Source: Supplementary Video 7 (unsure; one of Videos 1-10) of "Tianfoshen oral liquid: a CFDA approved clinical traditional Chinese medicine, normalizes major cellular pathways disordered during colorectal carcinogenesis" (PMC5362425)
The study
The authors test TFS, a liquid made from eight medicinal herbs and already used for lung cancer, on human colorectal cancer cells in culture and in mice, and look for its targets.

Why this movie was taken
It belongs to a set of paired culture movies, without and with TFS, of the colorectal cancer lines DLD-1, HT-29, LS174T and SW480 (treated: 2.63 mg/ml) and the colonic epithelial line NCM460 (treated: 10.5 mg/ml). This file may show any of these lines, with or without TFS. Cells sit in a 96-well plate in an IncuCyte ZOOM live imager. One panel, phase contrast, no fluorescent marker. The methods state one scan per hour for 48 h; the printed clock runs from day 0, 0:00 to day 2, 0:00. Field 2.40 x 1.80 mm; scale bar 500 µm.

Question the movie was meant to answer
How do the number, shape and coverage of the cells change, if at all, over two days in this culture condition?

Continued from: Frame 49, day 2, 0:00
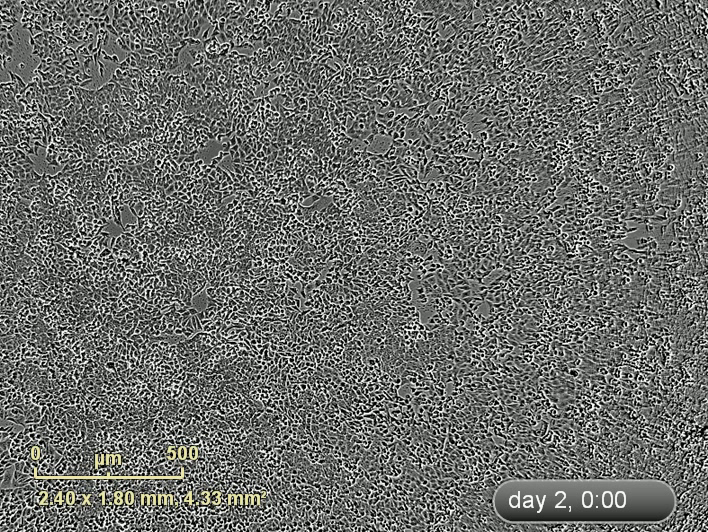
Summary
Colonic epithelial cells build a sheet by gripping plastic through integrins, extending actin-driven margins, holding neighbours and dividing. At day 0, 0:00 most cells were round, single or in small clumps, with wide bare plastic between them. Over the next hours neighbouring groups linked up, and through 16:00 the islands kept changing shape, so crawling and cortical tension seemed nearly balanced. Growth ran underneath from early on: by day 0, 12:00 there were roughly a quarter to a third more cells, and covered area had risen in step.

Islands widened and filled, and by day 1, 5:00 they formed an open network, by 16:00 a packed sheet with holes. Pointed margin cells then narrowed these holes, until by day 2, 0:00 the sheet was nearly continuous, with a few openings left. Division probably supplied most of the sheet, since cell number rose as much as coverage or more, although hourly frames did not resolve single mitoses. I saw no general detachment or breakup.

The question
The movie answers clearly for this well. Coverage rises steadily, from about a third of the plastic at the start to nearly half at day 0, 16:00, about 60% at day 1, 1:00, over 80% at day 1, 16:00 and about 90% at the end; the fastest gain, nearly 2% of the field per hour, comes around day 1, 0:00 to 6:00. Cell number roughly triples, nearly doubling in the first day; crowding makes the late counts approximate. Shape changes from mostly round to angular, closely packed cells, with spindles at margins; many cells stay compact.

File order points to Video 9, SW480 without TFS, but no label confirms it. In the movie that would be its treated partner, similar cells start at about 43% coverage, peak near 46% and end near 40%, with no lasting gain in number. If the identities hold, TFS blocks growth of these cells and this movie is the growing control.

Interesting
First, cells crowd inside islands while bare plastic lies beside them: plastic area per cell falls by about a fifth over two days. Cell-cell adhesion may outweigh substrate grip, or daughters may simply stay where they are born. SW480 shows membrane E-cadherin only in occasional patches (PMC7561197), so E-cadherin may not be the whole answer. Blocking E-cadherin, varying the matrix coating and labelling nuclei would test it.

Second, holes close gradually and at similar edge speeds. Four that I followed from day 1, 9:00 lost radius at roughly 2 to 4 µm per hour, so the smallest vanished first, with brief faster spells such as the invasion of the smooth-edged opening at day 1, 16:00 to 18:00. Geometry may explain more of the order than leader cells do. I am moderately sure closure is by crawling plus new cells; live actin imaging, Rac or myosin inhibition, and blocked division would separate crawling, contraction and proliferation.

Third, one isolated cell stayed compact in its gap from at least day 1, 3:00 to 10:00, apart from a more angular shape at 4:00, then elongated at 11:00 and by 12:00 became the long spindle that crossed the hole. Rounding can therefore be compatible with survival, which matters if shape is used to score toxicity. This is one cell, and division is not excluded; imaging every few minutes with a viability dye and a nuclear marker would decide.

